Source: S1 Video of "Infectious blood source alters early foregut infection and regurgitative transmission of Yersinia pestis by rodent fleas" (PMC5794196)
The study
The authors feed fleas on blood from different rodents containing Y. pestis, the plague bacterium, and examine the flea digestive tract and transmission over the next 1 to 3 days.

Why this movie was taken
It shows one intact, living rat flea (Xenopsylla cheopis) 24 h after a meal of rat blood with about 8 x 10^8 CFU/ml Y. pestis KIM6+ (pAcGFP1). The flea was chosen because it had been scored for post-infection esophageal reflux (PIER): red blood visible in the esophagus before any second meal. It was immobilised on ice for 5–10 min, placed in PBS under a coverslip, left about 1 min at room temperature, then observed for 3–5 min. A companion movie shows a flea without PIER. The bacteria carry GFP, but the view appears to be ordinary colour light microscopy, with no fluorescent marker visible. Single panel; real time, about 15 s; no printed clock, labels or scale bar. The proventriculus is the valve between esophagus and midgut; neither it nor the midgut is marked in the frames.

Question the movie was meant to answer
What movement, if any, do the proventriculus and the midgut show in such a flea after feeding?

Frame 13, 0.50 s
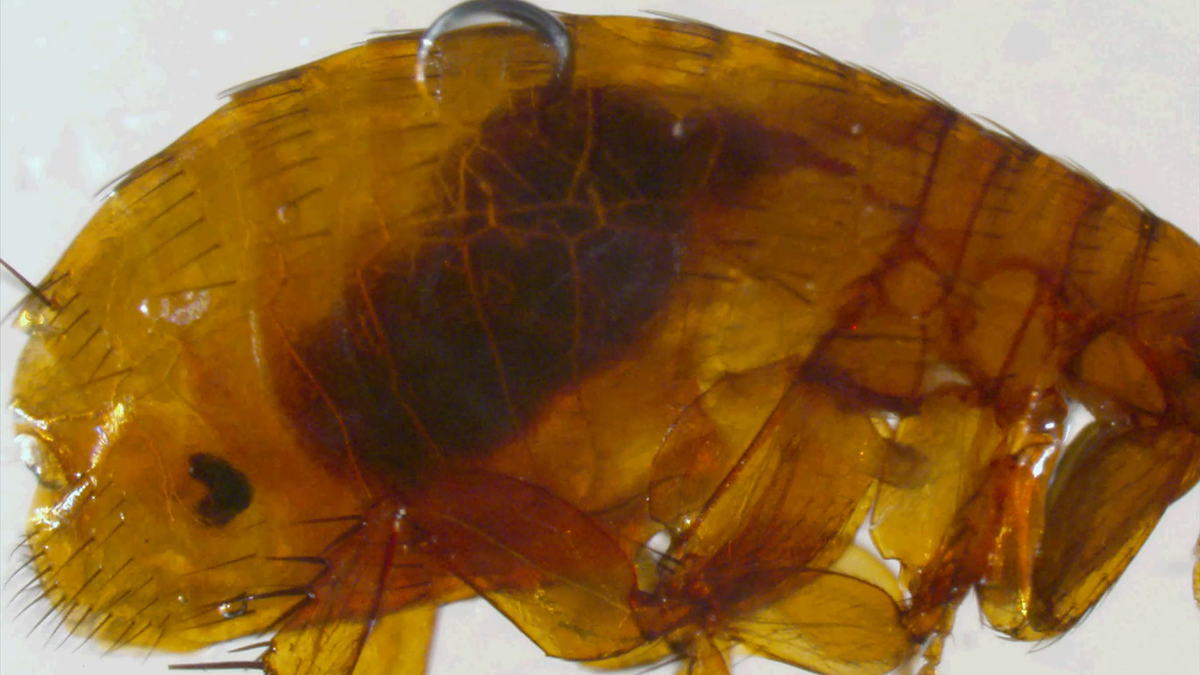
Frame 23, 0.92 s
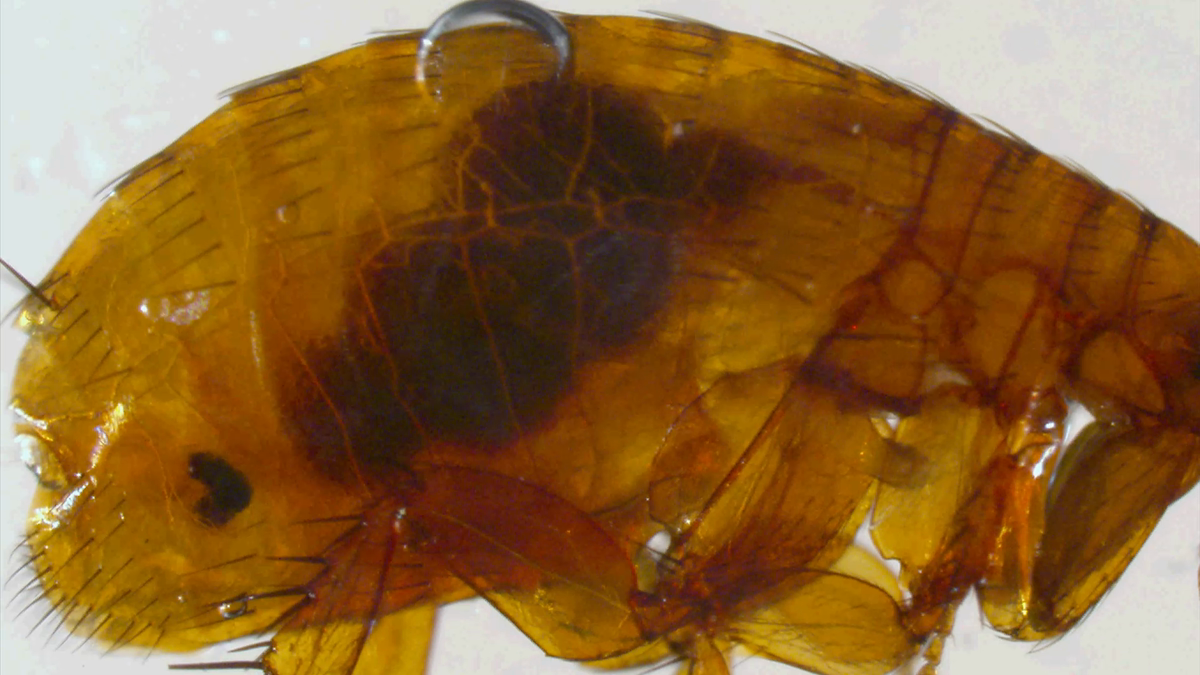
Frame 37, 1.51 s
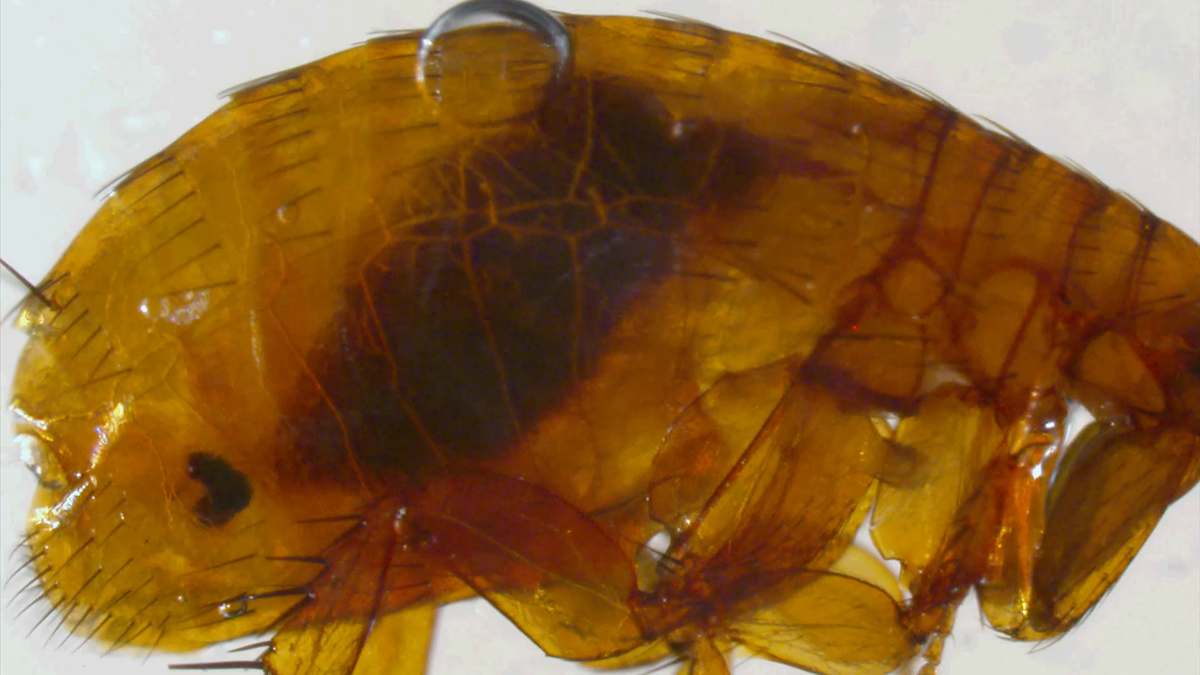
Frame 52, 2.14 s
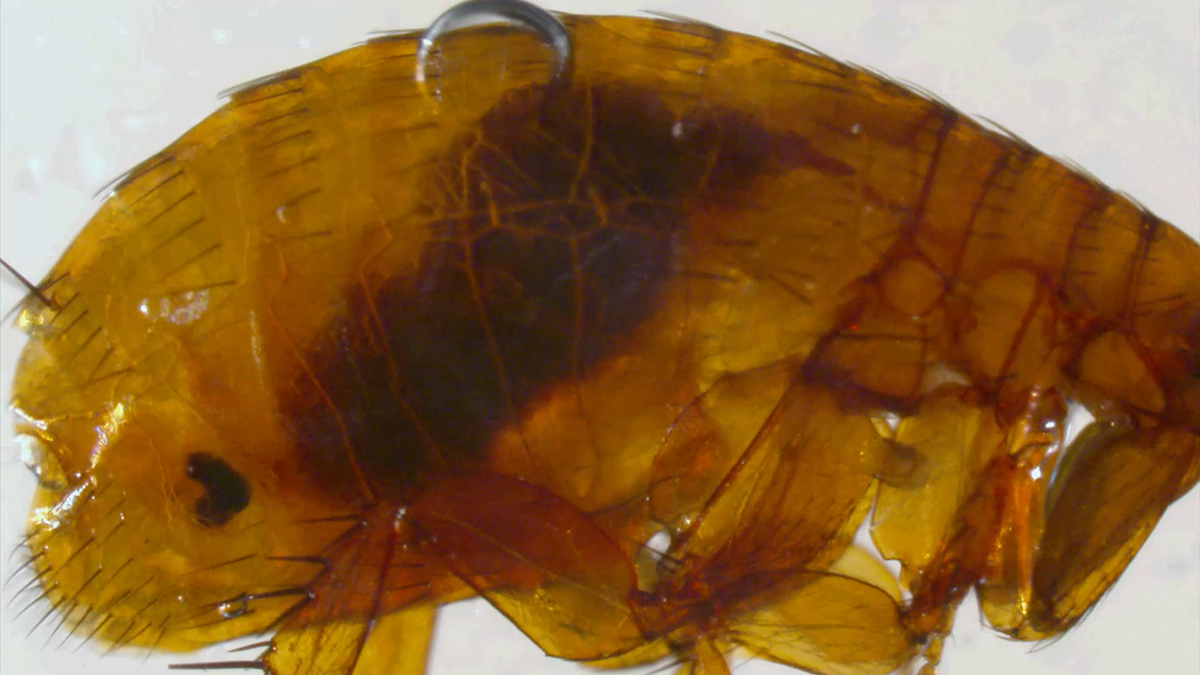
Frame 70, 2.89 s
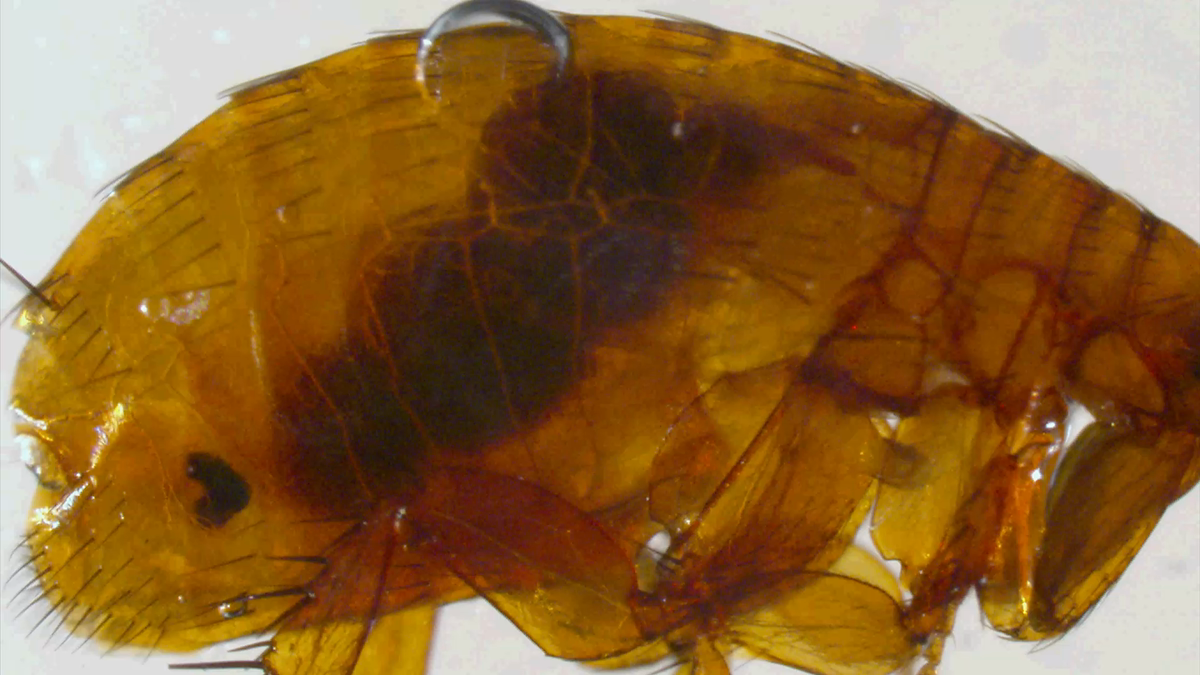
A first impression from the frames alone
A second, slower cycle of about six seconds runs beside the travelling rings, with a closely repeated shape sequence. Seen: rear-end contraction peaks at about 0.6, 6.75 and 13.05 s. Each time the meal gathers in the middle, is released both ways, the front lobe rises and the forward extension swings ventrally. Sac outlines at 1.51 and 1.68 s are closely matched about 6.0 s later, at 7.54 and 7.71 s, although the rear end is not identical. Inference: a rear pacemaker may set a slow programme on top of faster rings, so the gut may alternate between pushing forward and gathering or mixing. Three cycles are too few to establish a true period.

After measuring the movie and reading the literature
Rear of flea gut squeezes every six seconds
In one plague-infected flea the back of the midgut pulled in three times in 15 seconds, about 6.2 seconds apart, each time with a swing of the blood-filled front end, while separate rings moved forward every 2 to 3 seconds; one other flea made the same kind of squeeze, but the recordings are too short to show a regular slow rhythm.

The deciding test, a recording of minutes, does not exist: this movie holds three events and two intervals, so a true six-second period is untested, as are its cause and any net movement of the meal.

What is seen is clear. The flea midgut is a muscular bag that kneads its blood meal. Narrow rings travel towards the head, reaching the front six times in 15 s, 1.8-2.9 s apart. Separately, the rear quarter pulls in as a cap at 0.63, 6.79 and 12.99 s. These times hold over five thresholds. In 3 of 3 events the blood-filled forward extension shortens and drops ventrally, near 1.0, 7.1 and 13.9 s.

The first reader's timing is therefore right, and the similarity matrix dips at 6.16 s, sharply in the rear third. The 'closely repeated shape sequence' is overstated. Whole-gut similarity is at the 7.5th, 18th and 33rd percentile for the three cycle pairs; front and middle repeat only from cycle 1 to 2, and in that pair the rear does not. The front lobe rises clearly in 1 of 3 events, and the extension's third swing is late. Without detrending, the nearest matching frames lie at fast-ring lags.

Is the slow cycle independent? Three rings separate the first two rear events and two the next, delays between rear events and rings vary, and no triple of ring arrivals is as evenly spaced (0 of 20). This favours some independence. Against it, two such similar intervals arise by chance in about 3-14% of simulations, and the period was chosen after viewing. A pacemaker remains a guess. Struggling is a poor driver: a jolt accompanies 1 of 3 events, and a larger one has no contraction.

The companion flea, without PIER, shows one complete deep rear contraction at 7.3-7.4 s; usable footage also begins with the rear narrowed and relaxing. If that is another event, the interval is about 7.2 s. The contraction thus does not require PIER, but both fleas were infected and chilled, and neither condition has a control. Its front bulge at the contraction is barely larger than at another time, so forward pushing is not shown.

The paper reports peristalsis in 8 of 34 PIER+ fleas and describes churning, without timing in the passages read; six of its seven figures were viewed and show no motility. Travelling and local contractions coexist in Rhodnius, and one region of the Drosophila larval midgut contracts at 10-13 per minute. What is left as new is the timing and cap-like form in two fleas: a modest detail of ordinary gut motility.

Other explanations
(1) One rhythm: every second or third fast wave starts with a stronger rear squeeze. For: forward narrowing follows each release. Against: three rings between the first two rear events, two between the next, while the rear interval stays at 6.16/6.20 s; rear-to-next-ring delays vary (1.22, 1.34, 0.67 s), and so do previous-ring-to-rear delays (1.13, 1.97 s); no triple of ring arrivals gives equal intervals within 0.1 s (0 of 20). With so few events this does not exclude loose coupling. About 30%.
(2) Irregular contractions evenly spaced by chance. For: two random intervals of mean 6.2 s differ by under 0.15 s in 3-14% of simulations, depending on variability; the period was picked after seeing the data; S2 gives about 7.2 s. Against: onsets, troughs and ends give similar intervals, though they are not independent. About 35%, overlapping with (1). The contractions would still be real.
(3) Body-wall, struggling or hindgut movement. For: a dark organ behind the gut, probably the spermatheca, shifts by up to about 1.5 px around the events; a jolt coincides with 1 of 3. Against: the larger jolt has no contraction. About 10%.
(4) Splice, loop or camera artefact. Against: global effects timed differently, cycles are not copies. Under 2%.
(5) Specific to PIER or infection. PIER: not needed, since the PIER-negative flea also contracts. Infection: untested, both fleas were infected.
(6) Chilling, coverslip or PBS: untested in both fleas.

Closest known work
Nearest: PMC5794196 (source, opened): same movies; reports peristalsis and churning in words. Left as new: the timing and the cap-like form of the rear contraction.
PMC4405368 (opened by keyword, Rhodnius): counts complete anterior-to-posterior midgut waves and separately notes local contractions seen through the cuticle; same coexistence of travelling and local contractions, different insect, opposite wave direction, no rear-cap cycle in the passages read.
PMC2933646 (opened by keyword, Drosophila larva): contractions of one midgut region at about 10-13 per minute (calculated 5-6 s), controlled by local DH31 cells; similar rate and regional control, but a different region, stage and diet.
PMC7185726 (opened by keyword, rat flea): discusses antiperistalsis and proventricular pulsation, doubts that they carry bacteria forward; no timing.
PMC13305545, PMC5230758, PMC13318020 (opened by keyword): no match for peristalsis or contraction.
PMC10245550 (abstract only, chick): terminal contraction coupled to waves, vertebrate hindgut.
The source's reference 48 and older flea physiology were not available, so absence from print is not claimed.

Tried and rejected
Undetrended similarity matrix: dominated by the fast-ring lag and a near-still stretch at 8.4-10.2 s; only a modest 6.16 s dip in the mean. Frozen video in that stretch: rejected, frame-to-frame change is near the movie average. Body motion as driver: rejected by timing in 2 of 3 events. Fixed 3:1 locking to rings: not supported. Threshold artefact: rejected, times stable over five thresholds. S2 as an absence control: rejected, it shows the contraction. S2 period: unreliable because of the content jump. My first reading that the S2 front bulge shows forward pushing: withdrawn as evidence, 1103 against 1090 at another time.

